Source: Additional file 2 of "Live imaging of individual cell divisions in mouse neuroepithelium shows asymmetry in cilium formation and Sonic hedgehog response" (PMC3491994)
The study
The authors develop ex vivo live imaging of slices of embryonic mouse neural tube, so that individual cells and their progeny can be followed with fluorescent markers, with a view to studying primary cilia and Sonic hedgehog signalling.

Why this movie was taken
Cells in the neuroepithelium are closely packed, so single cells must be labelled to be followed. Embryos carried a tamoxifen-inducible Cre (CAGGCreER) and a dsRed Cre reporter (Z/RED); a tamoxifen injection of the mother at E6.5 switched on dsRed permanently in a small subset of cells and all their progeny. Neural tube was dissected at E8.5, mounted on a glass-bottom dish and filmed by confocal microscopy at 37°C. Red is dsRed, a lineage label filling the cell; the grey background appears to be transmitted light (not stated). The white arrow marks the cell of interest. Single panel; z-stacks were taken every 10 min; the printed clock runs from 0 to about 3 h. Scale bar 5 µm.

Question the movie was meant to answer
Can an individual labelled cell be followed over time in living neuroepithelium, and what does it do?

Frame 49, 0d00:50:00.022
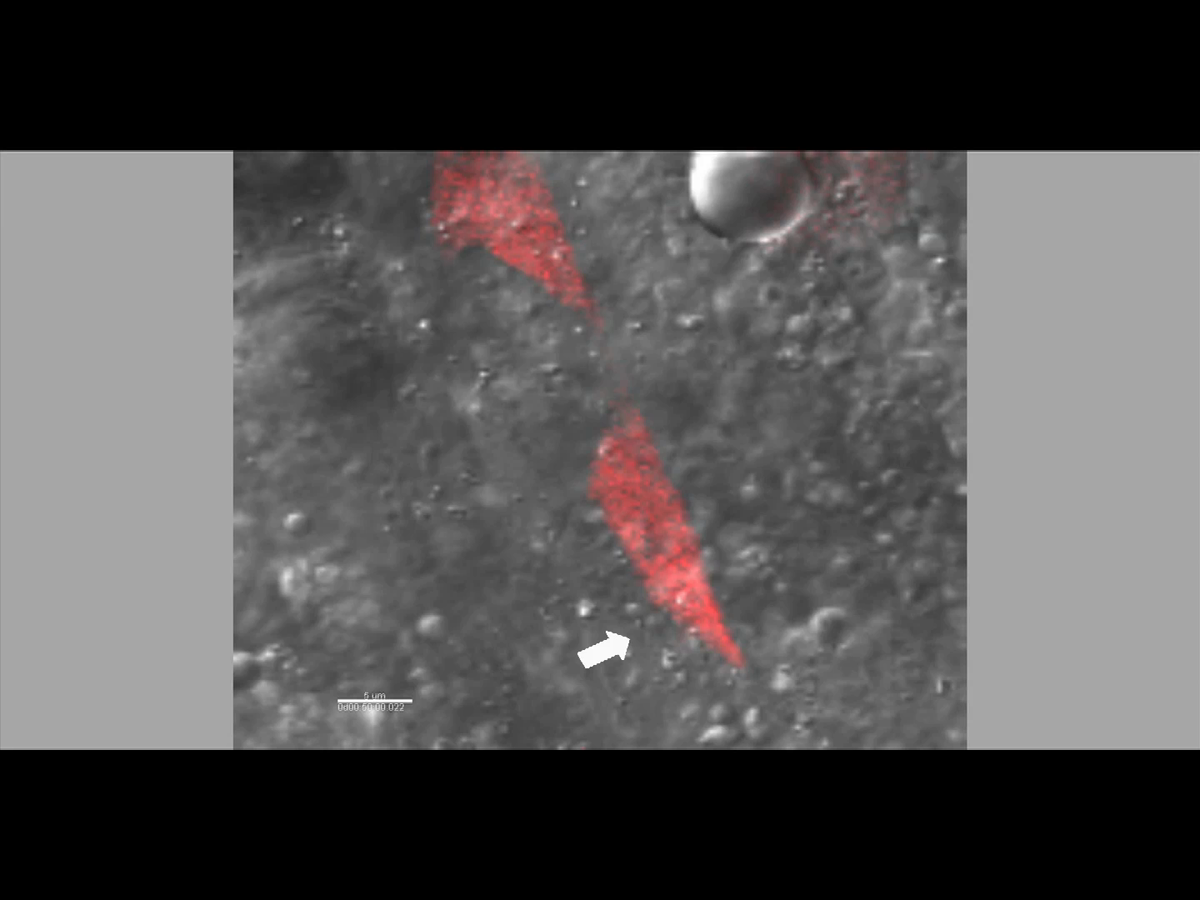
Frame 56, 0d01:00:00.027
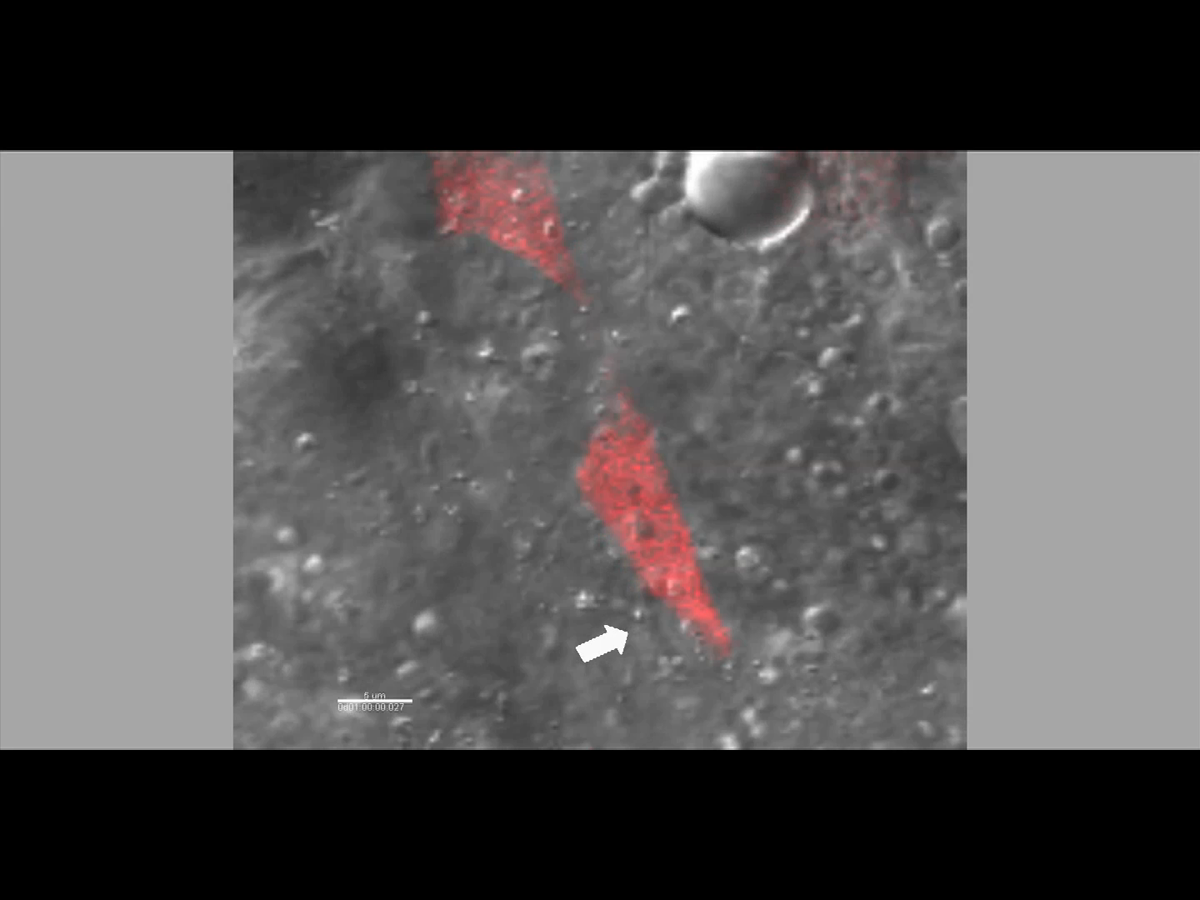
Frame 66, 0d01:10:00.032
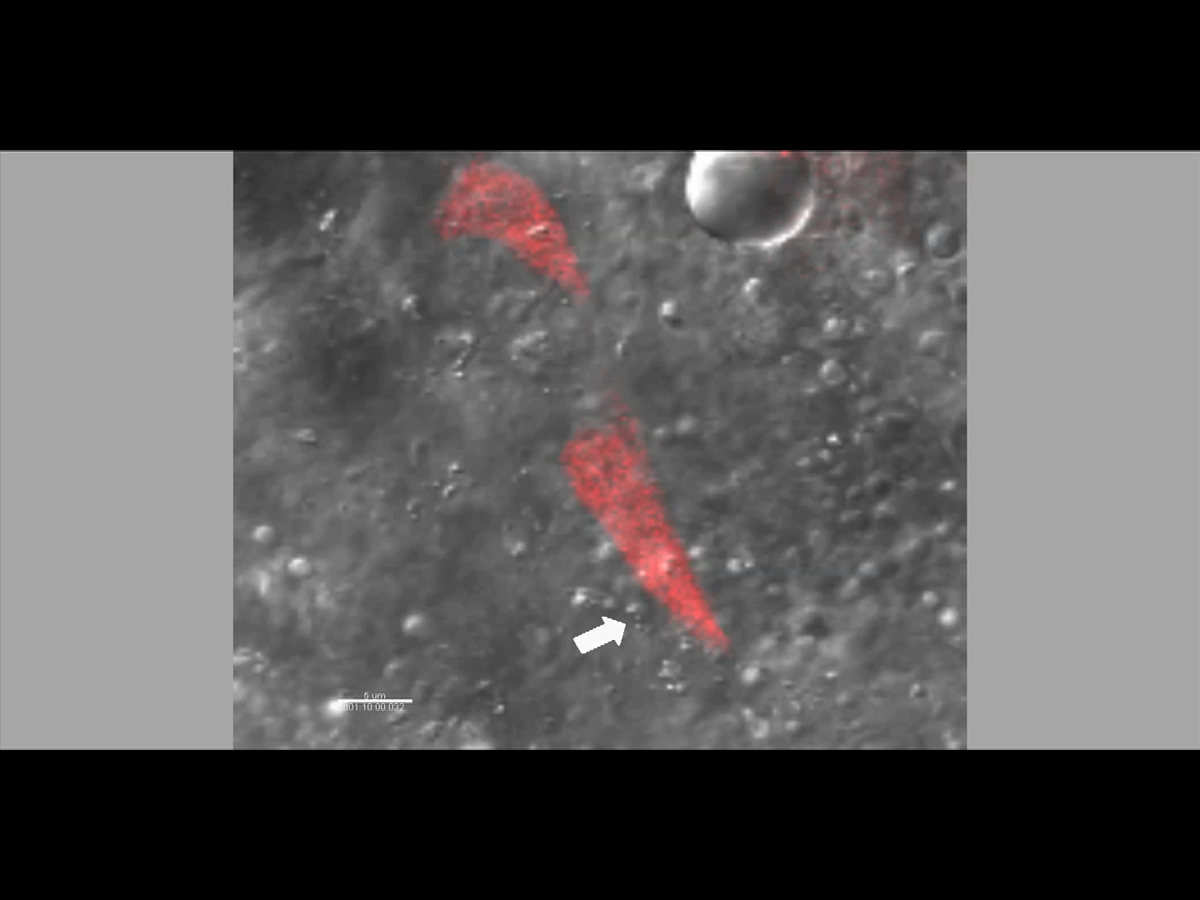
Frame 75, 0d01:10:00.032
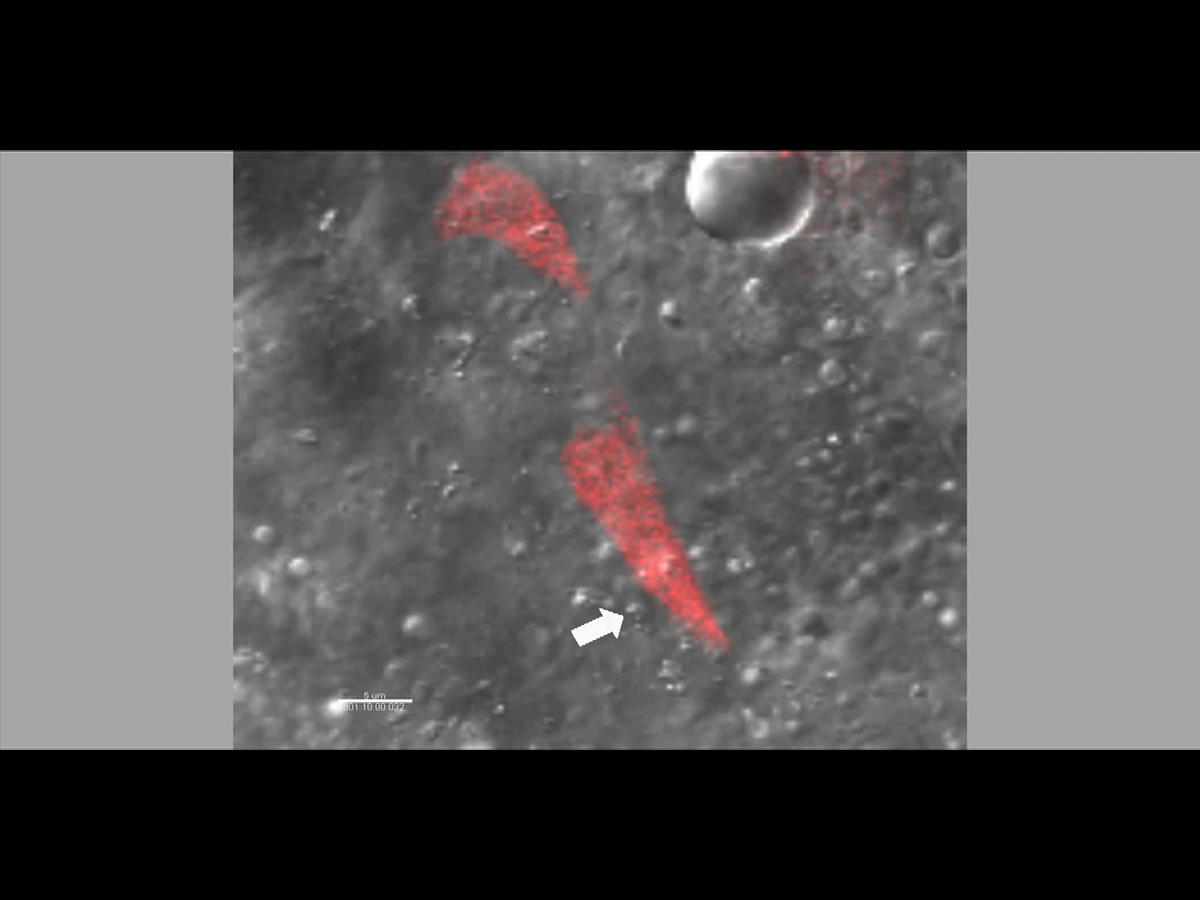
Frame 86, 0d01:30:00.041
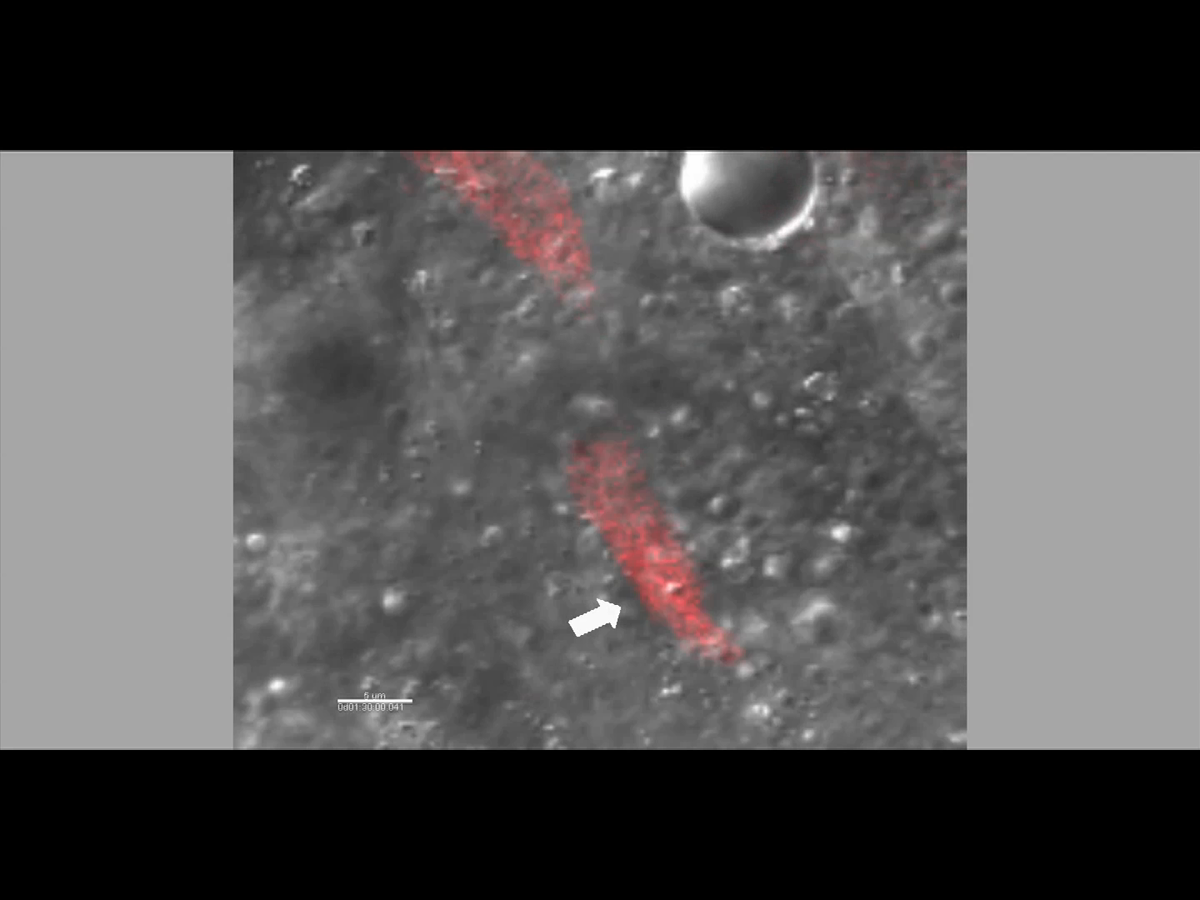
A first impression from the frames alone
The same off-centre process may survive mitotic rounding and pass to one daughter. Seen: a faint dsRed wisp leaves one side of the neighbour-facing shoulder, not its middle, at 50 min, 1 h, 1 h 10, 1 h 50, 2 h and 2 h 10. As the shoulder is absorbed, this line becomes the tip of the teardrop (2 h 20 to 2 h 40). At 2 h 50 and 3 h the daughter on that side is continuous with a strand on roughly the same line, while its sister shows no process. Known: some neural progenitors keep a thin process through mitosis, and one daughter may inherit it. Inference: recurrence at one anchor point before, during and after rounding favours an inherited process over one newly grown after cleavage. The alternatives are an overlapping labelled neighbour or different sections through several processes.

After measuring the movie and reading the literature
Dividing neural cell may keep its thin tail
In one dividing cell of early mouse neural tube, a thin thread points to one side before division and afterwards one daughter meets a thick strand on that side, but a labelled neighbour tapers to the same place, so this movie cannot tell whether the tail was inherited, regrown or the neighbour's.

The test that would settle this, following the strand in depth or in a second colour, cannot be run on this movie. What follows is one division, sampled at 19 time points, beside a neighbour with the same label.

The marked cell begins as a spindle about 18 µm long, rounds up and divides between 2 h 40 and 2 h 50. A faint wisp facing the neighbour is real: the background is zero, and a thin wisp or thread is traced at 7 of 12 time points from 50 to 160 min. It is nearly confined to one sector at most of these, though broader at 110-120 min. It starts towards one edge of the shoulder, but this is not a constant anchor. As the cell rounds, the tip becomes central and then lies slightly to the other side.

Continuity through rounding is weak. The wisp is unresolved at 80-100 min, and about 3 µm between cell and neighbour is dark at 140-150 min. Red signal bridges to the neighbour at only 2 of 12 points, clearly only at 160 min. Ten minutes later a strand 1.5-2.6 µm wide meets the upper daughter; its near-equal sister has only a short taper. At 170 min the strand runs into the daughter without a dip. At 180 min the junction is pinched: signal falls to 37 between 83 and 105 and width to 1.4 µm. That could be a neck in one cell or the border between two.

The neighbour tapers to the same line, and its left limb already occupies part of the strand's path at 160 min. The strand is two to three times brighter than that limb was, favouring the daughter, but a focus change could do this.

I put inheritance of a thinned process at about 45%, the neighbour at 35%, and retraction with regrowth at 20%. Cause and fate were not tested. Published cells do both: human neuroepithelial cells retract and regrow in both daughters, while radial-glia-like cells keep a thin fibre that thickens in one. Inheritance by one daughter is established in mouse cortex, and a similar tether exists in intestine.

The source paper does not mention the process in its text, legends or Figures 4-7, and 0 of 4 companion movies opened allow a repeat. This is at most a possible example of known behaviour; the original stacks could decide whose strand it is.

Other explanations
1. Neighbour abutting or overlapping the daughter (about 35%). For: it carries the same label and points at the cell throughout; its left limb occupies the strand's line at 160 min; the strand is pinched off from the daughter at 180 min, as two touching cells would look. Against: at 170 min there is no dip; the strand is 2.1-3.5 times as bright as that limb had been on matching rows (71-91 vs 20-38) while the rest of the cone stays faint. A focus change could produce that brightness.

2. Retraction and regrowth (about 20%). For: dark gap at 140-150 min; human neuroepithelial cells retract the process in 40/40 cases and regrow it on average 11.5 min after cytokinesis. Against: there both daughters regrow; here one daughter meets a strand over 5 µm long within one 10-min interval, and a thread shows at 160 min.

Focus or depth change alters the neighbour and the texture and could mimic thinning or thickening under any reading. Background is clipped at zero, so a missing wisp is not proof of a missing process.

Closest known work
Nearest: PMC5290330 (Subramanian 2017, relevant passages opened). Human forebrain radial-glia-like cells (12 described) keep a thinned, varicose fibre that one daughter keeps and that thickens again; neuroepithelial cells instead retract it (40/40). Same: possible thin-then-thick sequence. Differs: human, later stage, 3D tracing.

PMC5931692 (passages opened): mouse cortex, process narrows at M phase and one daughter inherits it, citing earlier work. Differs in tissue and stage.

PMC5702049 (passages opened): intestinal organoids keep a basal tether through metaphase; off-centre tethers are predicted to go to one daughter.

PMC4528075, PMC10570144: search openings only, not opened; no process inheritance mentioned there. Kosodo 2008 was not found by title search; known from memory only.

Left as new: at most one unproven example in mouse E8.5 neural tube.

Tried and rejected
Fixed anchor point: rejected, the offset moves across the midline. Unbroken link throughout: not supported, joined at 2 of 12 time points. Clean junction with the daughter: holds at 170 min, fails at 180 min; my first draft said there was no dark line and did not test 180 min. Single-sector wisp at every time: fails at 110-120 min. Drift correction by phase correlation and patches: estimates scatter too widely, so alignment is uncorrected. Noise as the cause of the wisp: rejected, clean background. Held frames as independent evidence: rejected.

